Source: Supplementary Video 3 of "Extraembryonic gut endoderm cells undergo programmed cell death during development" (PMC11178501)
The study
The authors label the embryonic and extraembryonic lineages of mouse embryos in two colours, to follow extraembryonic cells that join the gut endoderm. An mCherry-positive early embryo (morula) is aggregated with GFP-positive embryonic stem cells; both are diploid. Cells of embryonic origin carry GFP and cells of extraembryonic origin carry mCherry.

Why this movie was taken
It is part of the live imaging of lineage-traced embryos, here with an added dye. An E7.5 embryo, with no gene knocked out, was cultured outside the uterus and imaged by confocal laser scanning microscopy. GFP is green, mCherry magenta, and LysoTracker deep red, a dye for acidic compartments, is shown in cyan. The overview is a maximum-intensity projection (scale bar 100 µm); a yellow box marks a region. The last frame is a close-up labelled Lyso, with cyan only (scale bar 20 µm), probably of the boxed region. The printed clock reads 0 min in the first frame and 160 min in the last; the frame interval is not stated.

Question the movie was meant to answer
What do the mCherry-positive cells in the embryo do over time, and how does the LysoTracker signal relate to the mCherry signal?

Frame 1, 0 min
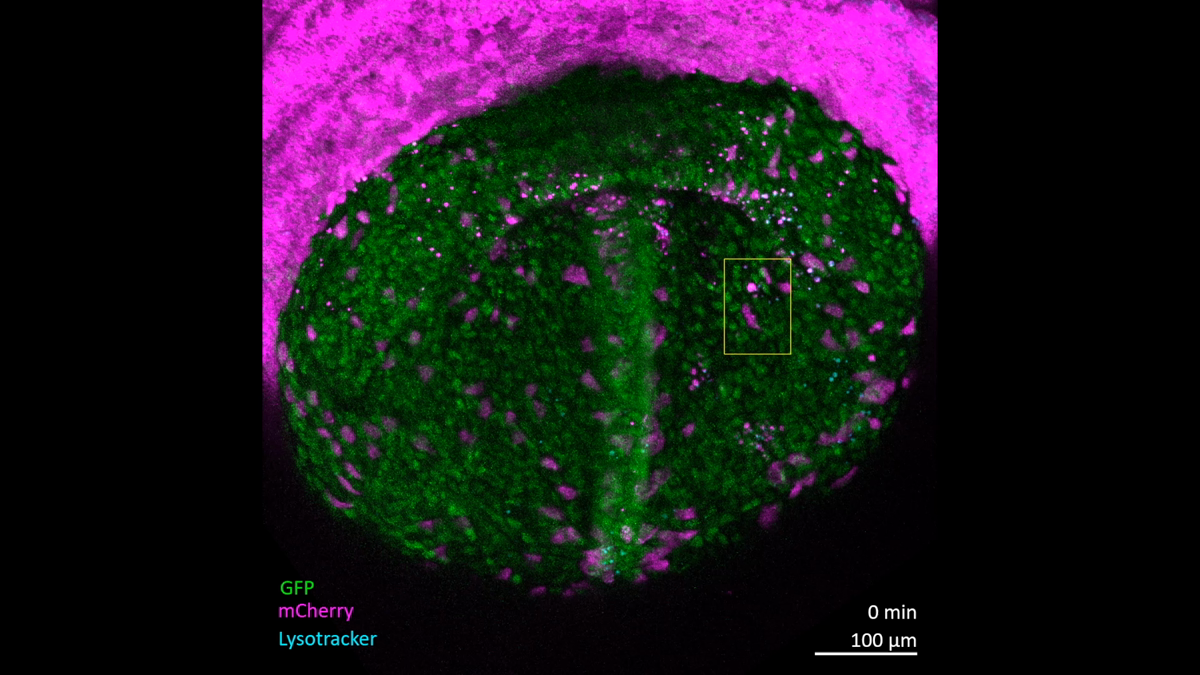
This E7.5 mouse embryo is building the outer epithelium that will become the gut. Before gastrulation, visceral endoderm covers the epiblast; from earlier lineage work, epiblast-derived definitive endoderm then inserts into that layer and disperses it, leaving a gut endoderm of mixed origin. Here GFP marks embryonic descendants and mCherry extraembryonic ones, so origin stays readable even when the two cell types share an epithelium.

Dispersal is already well advanced: the embryonic surface is mostly GFP-positive, with mCherry cells scattered singly or in small groups, while the extraembryonic region, probably the future yolk sac endoderm, remains a continuous mCherry sheet. The GFP-rich midline stripe, probably axial mesoderm, has few mCherry cells along most of its length, with more beside it and at its ends. The arched fold at one end of it is probably the forming head fold.

Besides intact mCherry cells, there are round mCherry specks far smaller than a cell, some paired or clustered. These could be fragments of dying cells, perhaps engulfed by neighbours, or endocytic vacuoles of living visceral endoderm. LysoTracker tests whether such compartments are acidic, and mCherry resists acid well enough to stay visible there. Some specks near the arch already appear to carry both signals, others only one. A single frame cannot show how they arose.

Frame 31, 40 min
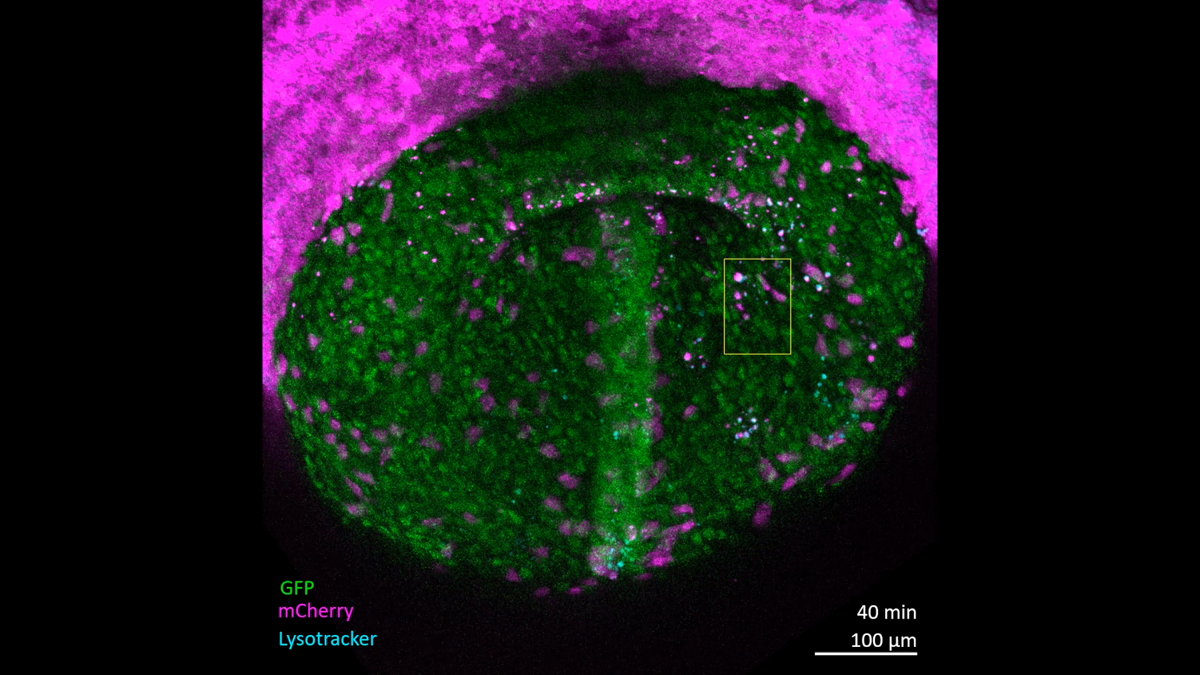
Several mCherry cells of extraembryonic origin break up within the gut epithelium in these 40 min. In the boxed region, the elongated cell below a bright round body is replaced by 20 min by smaller rounded pieces, which lie in a short chain at 40 min. Beside the midline, another cell is compact and bright at 20 min and a group of small specks at 40 min. On the far flank, a third gives way to scattered specks by 20 min, and by 40 min a new round body, probably one of its pieces, lies next to an older one. Condensation and fragmentation suggest apoptosis, although no caspase or membrane marker confirms it. Two other mCherry cells in the boxed region stay whole and come nearly end to end, and most scattered mCherry cells elsewhere persist, so the loss is not synchronous.

Further back along the same flank as the box, a cluster of mainly mCherry specks draws closer together and gains LysoTracker, already by 20 min. Its contents are probably entering acidic compartments, as expected if neighbours engulf debris and lysosomes fuse with the phagosomes. Continued dye loading could contribute, since LysoTracker-only specks also become clearer along the midline and flank. Many mCherry specks on the opposite side remain without LysoTracker; they may be less acidified, or the dye may reach them poorly.

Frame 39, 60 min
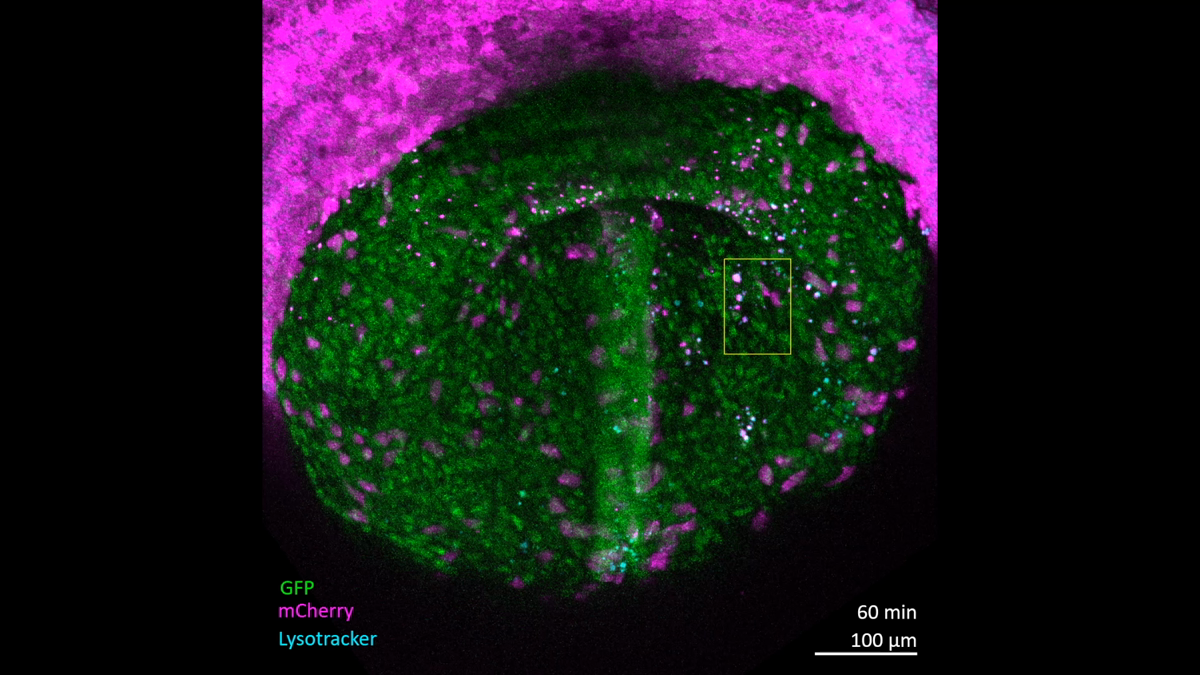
Fragments of extraembryonic cells are now acidifying within the gut epithelium. In the boxed region, the pieces of the broken-up mCherry cell are smaller and rounder, and several now carry LysoTracker that was mostly beside them at 40 min. Beside the midline, the specks of another recently broken cell have become two rounded bodies with some LysoTracker. In a cluster of fragments between the midline and the box, pieces that overlapped as one large body at 40 min lie apart again, and several carry both signals. On the far flank, the newer of two adjacent bodies gains strong LysoTracker while the older stays mainly mCherry, so each compartment seems to acidify on its own schedule, not simply with age or dye exposure.

Phagosomes fusing with lysosomes inside neighbours would explain this within 20 min, but acidification inside the dying cell remains possible; in mouse blastocysts, LysoTracker alone could not tell the two apart [PMC8085119]. A projection can also overlay separate depths, and no engulfing cell is outlined.

The two neighbouring living mCherry cells now touch end to end, and both are still whole. Most other mCherry cells persist.

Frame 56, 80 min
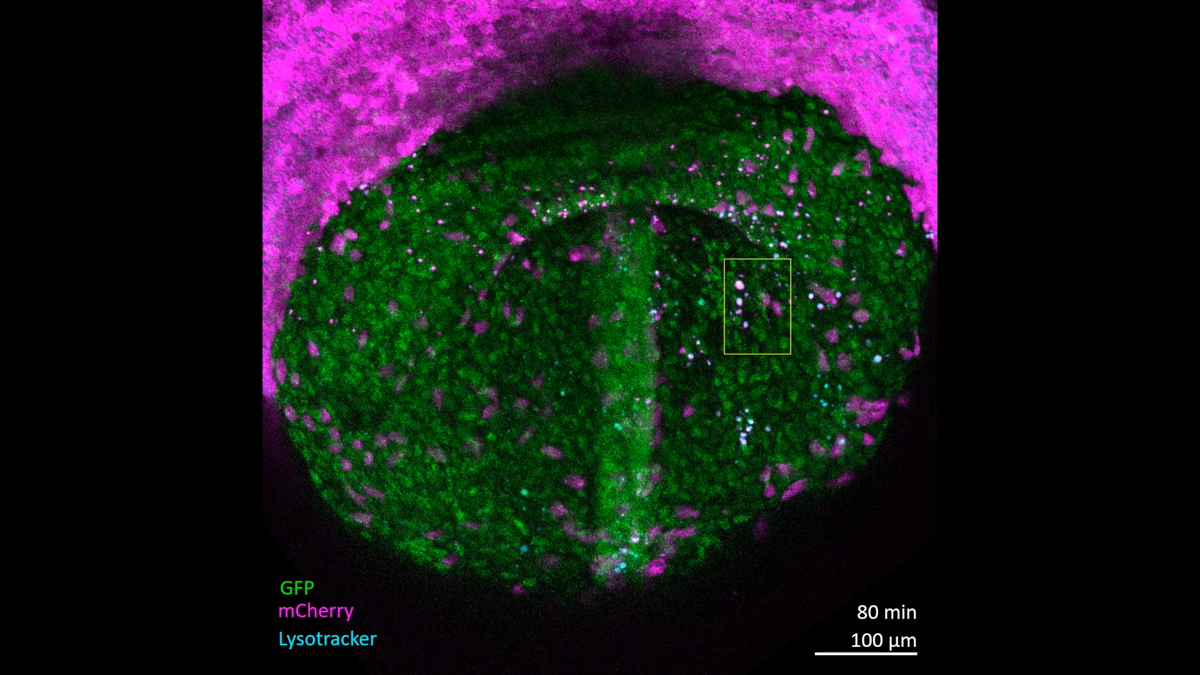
Extraembryonic debris keeps moving into acidic compartments while most whole mCherry cells remain in the gut epithelium. In the boxed region, the remnants of the broken-up cell stay in place as compact, rounded bodies, most now carrying both signals. On the far flank, the mainly mCherry partner of the acidified body is no longer distinct, leaving a single strongly LysoTracker-positive body; the two may have fused, as maturing phagosomes can, or one may have moved behind the other.

The cluster further back has spread slightly and shifted toward LysoTracker over mCherry. This fits continuing acidification followed by slow protein digestion, although mCherry's resistance to lysosomal proteases makes its loss a poor clock.

The two neighbouring living cells, in contact at 60 min, are now parted by a narrow gap. The upper one is shorter and broader, which fits a change of shape, and neither has clear LysoTracker. New LysoTracker specks without obvious mCherry along the anterior midline probably include ordinary lysosomes, or further dye loading.

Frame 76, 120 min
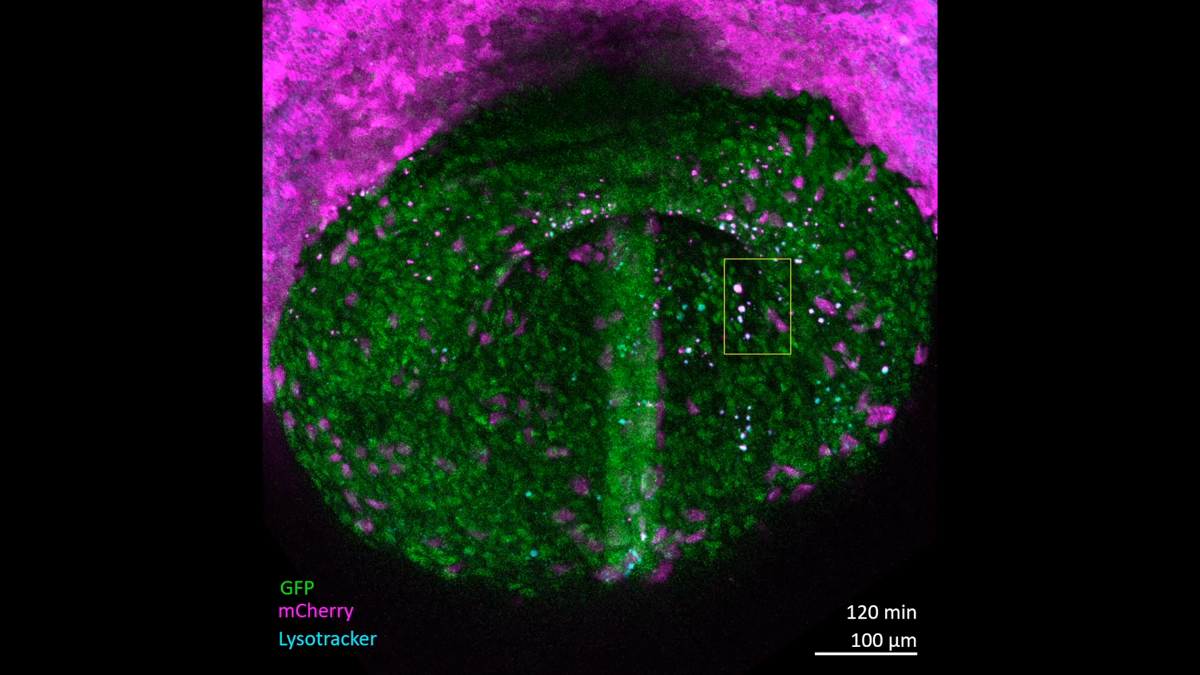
The gut epithelium now holds two different fates for its extraembryonic cells: debris lingering in acidic compartments, and whole cells that stay alive and change shape. In the boxed region, the remnants of the broken-up cell remain a short chain of compact bodies, mostly with both mCherry and LysoTracker. Persistence for over an hour suggests that digestion is much slower than fragmentation and acidification, though mCherry's stability exaggerates this.

The two neighbouring living cells now meet so closely that they share one elongated outline, without clear LysoTracker in either. On the far flank, a rounded mCherry cell is replaced by two smaller adjacent ones by 100 min, also without LysoTracker, probably a division.

Further back, the acidic cluster stretches into a sparser line, perhaps carried apart as the epithelium rearranges. More specks along the arch's opposite side now show LysoTracker, through later acidification or slower dye access.

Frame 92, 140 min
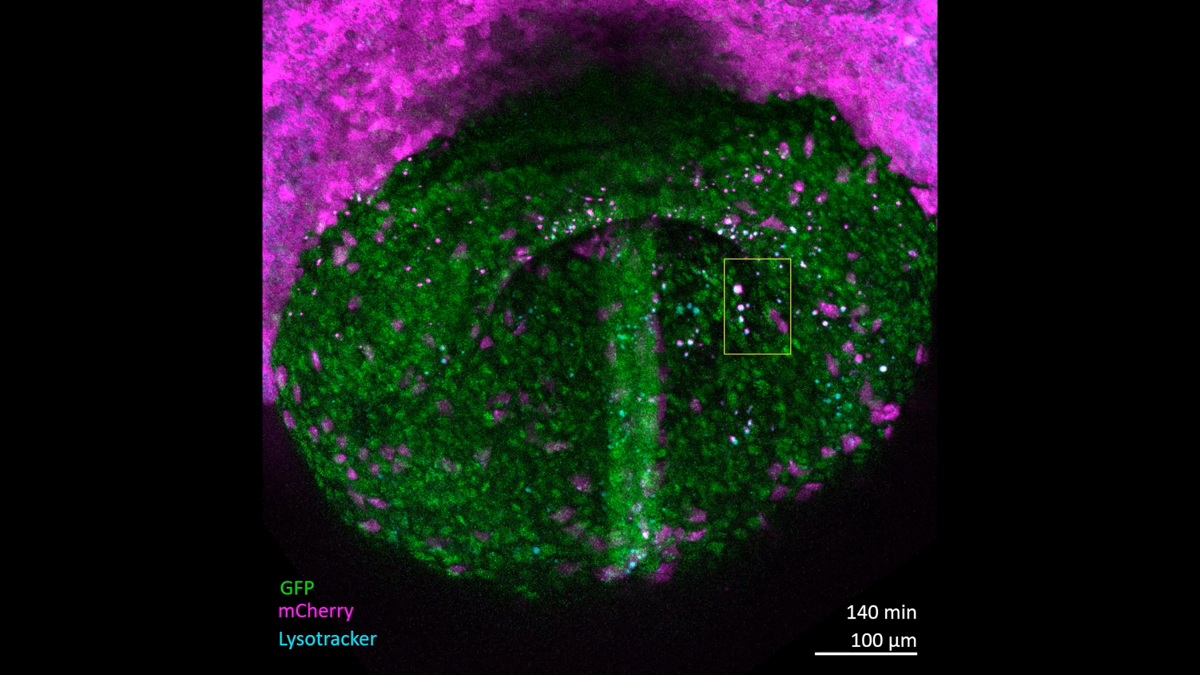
Slow clearance continues while the surrounding gut endoderm keeps reshaping. In the boxed region, the chain of compact remnants barely changes and most still carry both mCherry and LysoTracker, so these compartments remain acidic without visibly emptying. The two neighbouring mCherry cells are still whole and have no clear LysoTracker, which suggests that neither is dying.

Further back, the acidic cluster is dimmer and less linear. Digestion could contribute, but both signals weaken together, so loss of acidity or a shift in depth is equally possible. More small LysoTracker specks without obvious mCherry line the midline, and the extraembryonic sheet has gained a faint LysoTracker haze that has built up steadily since the start. Extraembryonic visceral endoderm normally has large apical lysosomes that take up this dye [PMC6629654], so acidity alone does not identify debris, and dye is probably still accumulating.

The arched fold's edge moves up to about 10 µm backward while the boxed remnants hold their place, perhaps as the head fold and early foregut pocket deepen. Within the fold, near its lateral edge, one mCherry cell takes on a broad triangular outline, probably a living cell spreading or being stretched by that folding.

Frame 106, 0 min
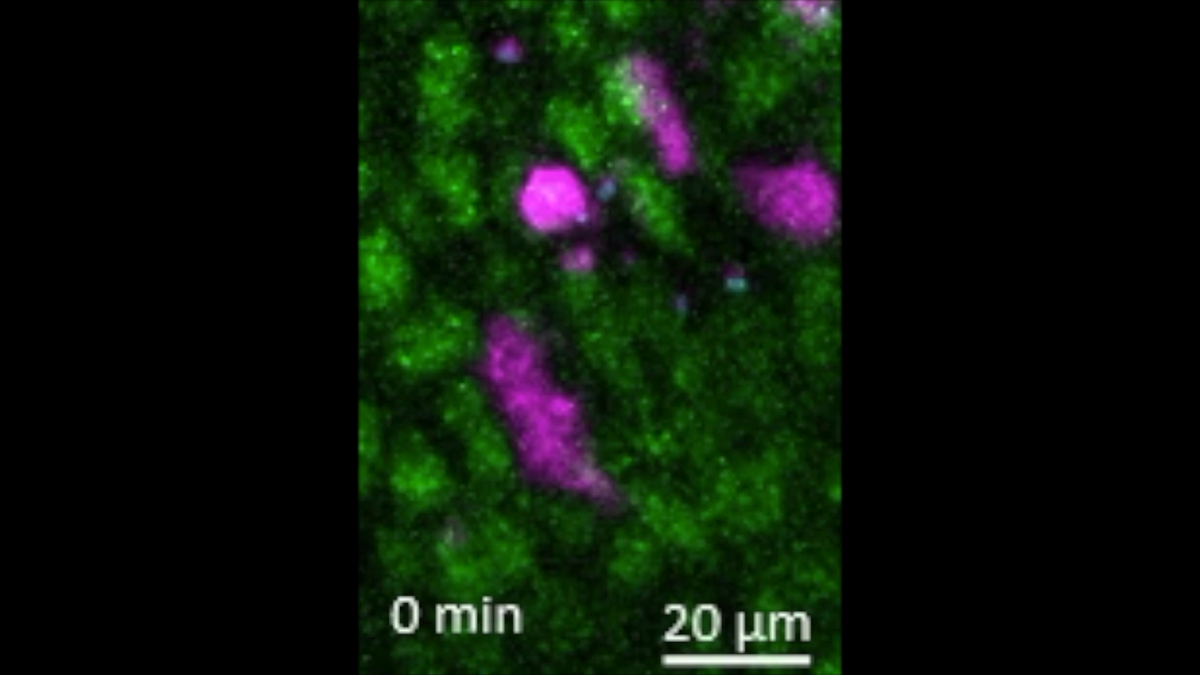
At the start of the recording, now seen again at higher magnification, the boxed epithelium holds extraembryonic cells at different stages of loss. The large elongated mCherry cell that later breaks up is still whole: about 30 µm long, tapered at one end, with uneven mCherry and no clear LysoTracker in its body. This supports acidification following fragmentation, not preceding it.

Next to it, the bright round body is 10–12 µm across, compact and more intense than the other mCherry cells, with a smaller fragment below and a tiny LysoTracker speck at its edge. It is probably a condensed, dying cell, although rounding for mitosis can look similar in a single image. Two further mCherry cells nearby are whole. Small LysoTracker specks among the GFP cells could be the neighbours' lysosomes, but no boundaries show who owns them.

By 160 min in the overview, the remnant chain and the two neighbouring whole cells persist, while the cluster further back fades further, through digestion, lost acidity or a depth shift.

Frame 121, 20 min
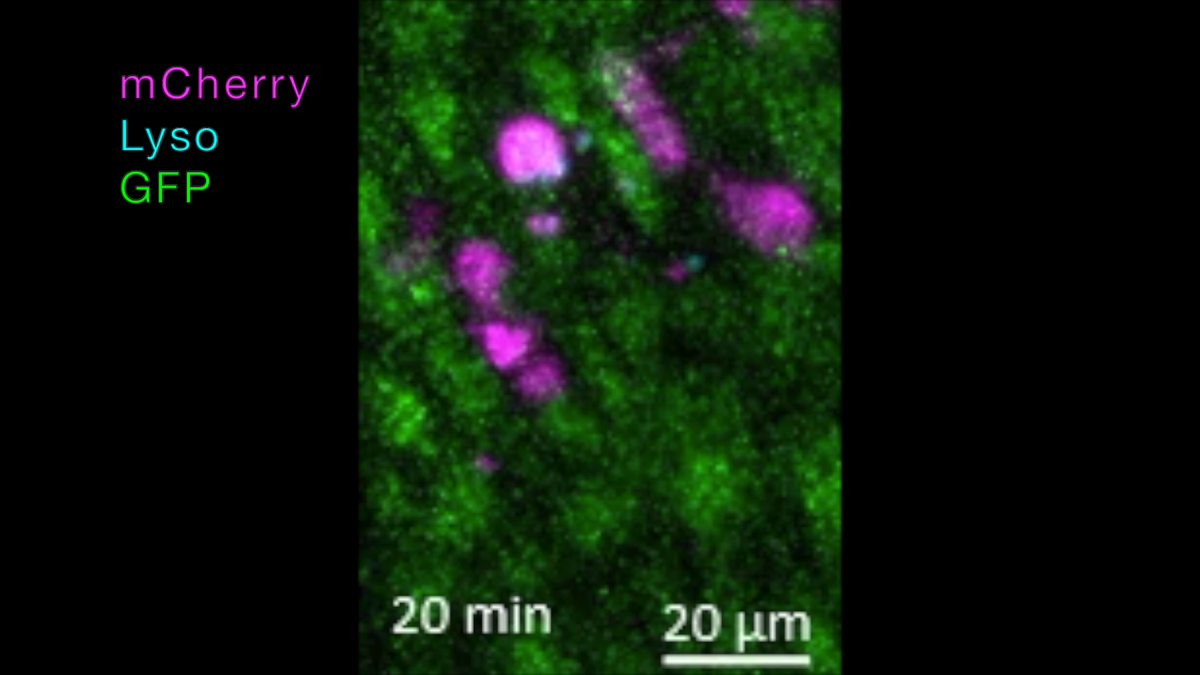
The elongated extraembryonic cell breaks apart within a single 20 min interval, and it does so before its contents become acidic. It is replaced by a chain of three unequal, rounded mCherry bodies, each roughly 6–8 µm across and still without clear LysoTracker. The middle body is brighter than the original cell was, as expected if cytoplasm condenses while the cell shrinks. Unequal pieces of differing brightness fit apoptotic fragmentation better than division, though a thin bridge of mCherry may still link the upper two.

The round body nearby is further along: LysoTracker is strongest in a crescent along one edge, but weaker dye already lies beneath its intense mCherry across the body. This could be engulfed debris becoming acidic as a neighbour's lysosomes fuse with it, or an acidic compartment inside the dying cell; no membrane marker distinguishes them. It remains round, compact and undivided, which weakens the mitosis alternative. The other two large mCherry cells stay whole, so death is selective among neighbours sharing this epithelium.

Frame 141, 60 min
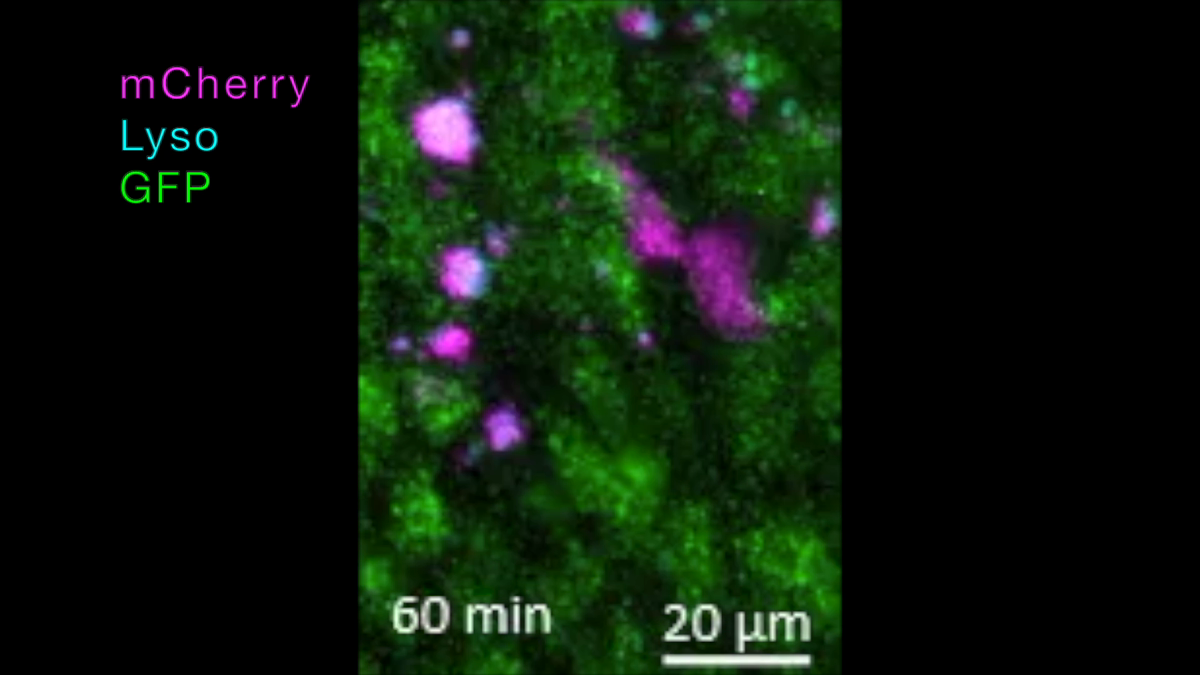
The pieces of one dead extraembryonic cell now acidify one by one, 20 to 60 min after it broke up. By 40 min the bridge between the upper two pieces is gone and three separate mCherry bodies remain, still with little LysoTracker inside. By 60 min they are smaller and rounder: the upper one holds the strongest LysoTracker, displaced to one side, the lower one carries both signals throughout, and the middle one is still mainly mCherry. This staggering suggests that each piece sits in its own compartment, probably a phagosome inside a GFP-positive neighbour, acidifying as lysosomes fuse with it. The one-sided cap on the upper piece could come from lysosomes at its edge, but a shift of 1–2 µm between the two channels would look the same. In the older round body, LysoTracker now overlaps mCherry across most of the body and is stronger than before.

The two elongated mCherry cells stay whole without clear LysoTracker, and one broadens where it meets the other end to end.

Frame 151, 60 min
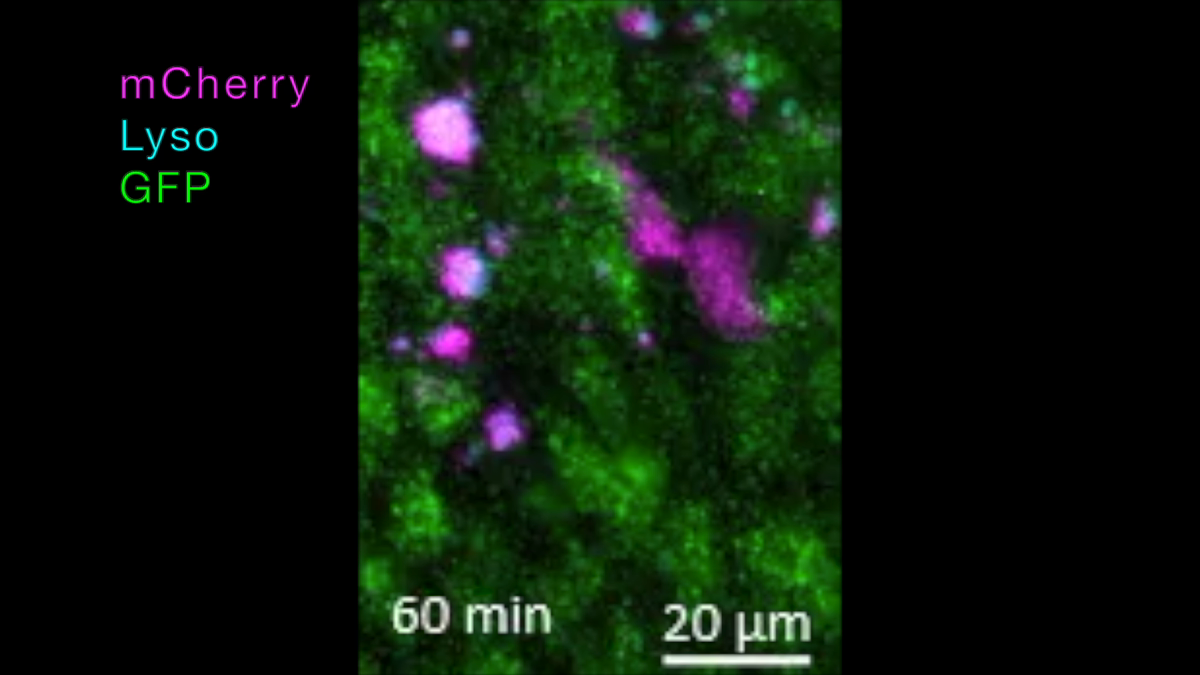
The epithelium has not changed, because no biological time has passed: the clock still reads 60 min and the same time point is being held. The unequal acidification of the dead cell's pieces, with strong LysoTracker in one, weaker overlap throughout another and little in the third, is therefore a single snapshot. It says nothing more about how fast each compartment matures.

The held view does sharpen the contrast between the two fates. The two touching elongated mCherry cells have diffuse, moderate mCherry across broad, tapered bodies without clear LysoTracker, as expected for intact cytoplasm. The debris is compact and brighter, and mostly carries both signals. GFP surrounds much of the debris, which is compatible with engulfment by embryonic neighbours, but without cell outlines it could equally lie between cells or at another depth.

